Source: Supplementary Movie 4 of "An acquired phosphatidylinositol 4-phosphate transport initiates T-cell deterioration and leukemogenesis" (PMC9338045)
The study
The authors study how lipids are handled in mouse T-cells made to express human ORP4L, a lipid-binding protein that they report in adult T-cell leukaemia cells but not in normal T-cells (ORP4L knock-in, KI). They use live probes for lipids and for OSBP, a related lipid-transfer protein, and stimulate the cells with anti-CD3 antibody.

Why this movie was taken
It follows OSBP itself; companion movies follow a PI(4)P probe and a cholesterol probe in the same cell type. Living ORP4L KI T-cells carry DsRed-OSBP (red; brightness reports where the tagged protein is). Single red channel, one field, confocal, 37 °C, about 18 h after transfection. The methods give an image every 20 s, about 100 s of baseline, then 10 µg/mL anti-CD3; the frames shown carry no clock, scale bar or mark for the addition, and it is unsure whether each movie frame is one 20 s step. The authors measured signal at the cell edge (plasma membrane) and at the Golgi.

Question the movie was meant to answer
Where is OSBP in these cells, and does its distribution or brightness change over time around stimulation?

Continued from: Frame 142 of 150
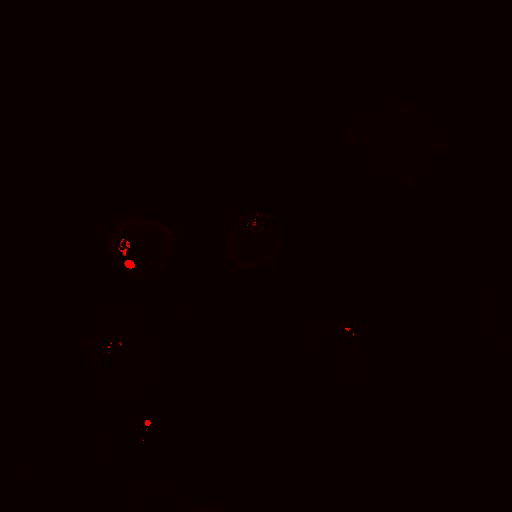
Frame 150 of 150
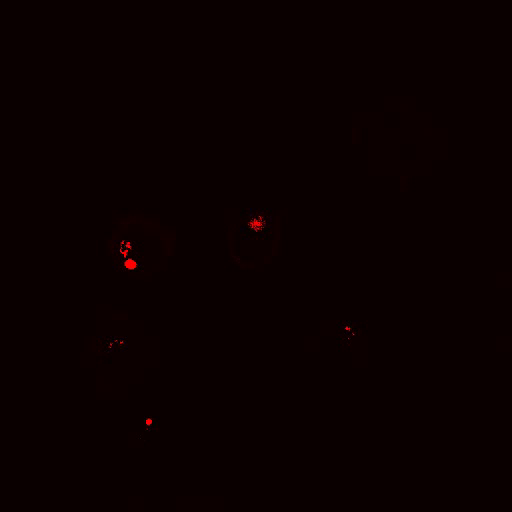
OSBP ends the movie mainly on internal membranes, with only a faint trace at the cell edge. The clearest cell again swings on its own: its OSBP is sparse grains at frame 143, a cluster at 145, weaker at 146, dense by 148–149 and loosely grainy at 150. The pool keeps returning to the same place beneath the upper edge, so a persistent Golgi region or endosome cluster bobbing through the plane explains it better than repeated release and rebinding. The rim does not vary in step.

The left neighbour does not merely regain its early pattern. Its Golgi-like ring ends at about twice its brightest early signal, and its compact body is about a quarter larger than at 142 and at its largest of the movie. Better focus or a net gain of OSBP there could explain this. The dim cells' specks only flicker.

Over the whole movie, rims rose smoothly about sevenfold to a peak near frames 97–101 and fell back, while internal structures thinned and then returned. That would fit OSBP moving transiently to the plasma membrane and back to the Golgi. Focal drift could explain the internal part, but less easily a large edge change in outlines of almost constant size. The rise is shared by poorly labelled cells and the anti-CD3 addition is unmarked, so stimulated OSBP relocation remains unproven here.

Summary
OSBP exchanges lipids between the ER and membranes carrying PI(4)P, in other cells chiefly the trans-Golgi, delivering cholesterol and removing PI(4)P. Its location therefore partly reports where PI(4)P is available. Times below assume 20 s per frame, which is unconfirmed.

At the start, OSBP sits on Golgi-like patches in a few cells, with no visible rim. All internal structures brighten together between frames 6 and 7 (about 2 min, the expected time of anti-CD3 addition). Faint rims become visible in all cells at frame 26 (about 8 min), when compression stops hiding them. They then rise smoothly, about sevenfold, to a peak near frames 97–101 (32–33 min). By then the left neighbour has lost its puncta but kept a compact body, and the clearest cell has no obvious internal pool. Meanwhile, the cells extend and retract surface folds, probably through actin.

Rims fall from about frame 102 and are nearly back to their first visible level by 133 (44 min). Puncta return abruptly at frames 120–121 (40 min), including in dim cells. By frame 150 (about 50 min), OSBP is again mainly internal, and in the left neighbour brighter there than at any earlier time.

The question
The movie answers this partly. It shows where tagged OSBP can be found: on off-centre, Golgi-like membranes (frames 1, 51 and 150) and at the cell edge (strongest at 97–101). Without a Golgi marker, the internal identity is an inference.

The apparent distribution does change, from internal to edge and back. Two parts need separating. The internal changes often come in single-frame steps shared by several cells (6–7, 120–121), which points to focus. The edge change is smooth, passes through the second step without a jump, and occurs while the outlines keep almost the same radius, so drift toward the cell equator explains it less well. It could be real redistribution. However, the poorly labelled cells show the same proportional rise, the addition is unmarked, and there is no unstimulated control, so the movie does not show that anti-CD3 causes it.

New plasma-membrane PI(4)P is a weak explanation for the rim. In the companion PI(4)P-probe movie the edge signal falls to a few per cent by frames 51–81 and recovers from about frame 90, so OSBP's edge signal rises mostly while that probe is low and falls while it recovers. That probe declines from its first frame and bright dots nearby fade too, so bleaching contributes. In cytotoxic T-cells, PI(4)P is also lost at the synapse within 2 min of contact (PMC6162341). Total OSBP cannot be judged from one plane.

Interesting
First, the left neighbour's compact body follows the Golgi-like puncta until about frame 75, then persists when they vanish (frames 93–106) and ends the movie at its largest. It may be an endosome or lysosome holding OSBP, or a DsRed aggregate. I am confident that it diverges from the puncta, but not of its identity. The isolated bright body is a similar inclusion inside a dim cell. Golgi and lysosome markers, photobleaching recovery and a monomeric tag would distinguish these.

Second, the clearest cell's grainy mass repeatedly disappears and returns near one place (frames 7–46 and 121–150), in the late phase without matching swings in its neighbour. A mobile Golgi region is likely. OSBP and PI(4)P do travel in waves along the Golgi of other cells (PMC10664280), so cycles of binding are possible but less likely. Fast z-stacks with Golgi and PI(4)P markers would tell.

Third, folds and spikes turn over cell by cell while the bodies stay rounded, and rim signal concentrates in them. The remodelling is clear; its link to stimulation is not. Folded membrane may mimic OSBP recruitment locally, though not along the whole rim. A membrane dye for ratio imaging, a PI(4)P-binding mutant, actin inhibition and an isotype-antibody control would test this.

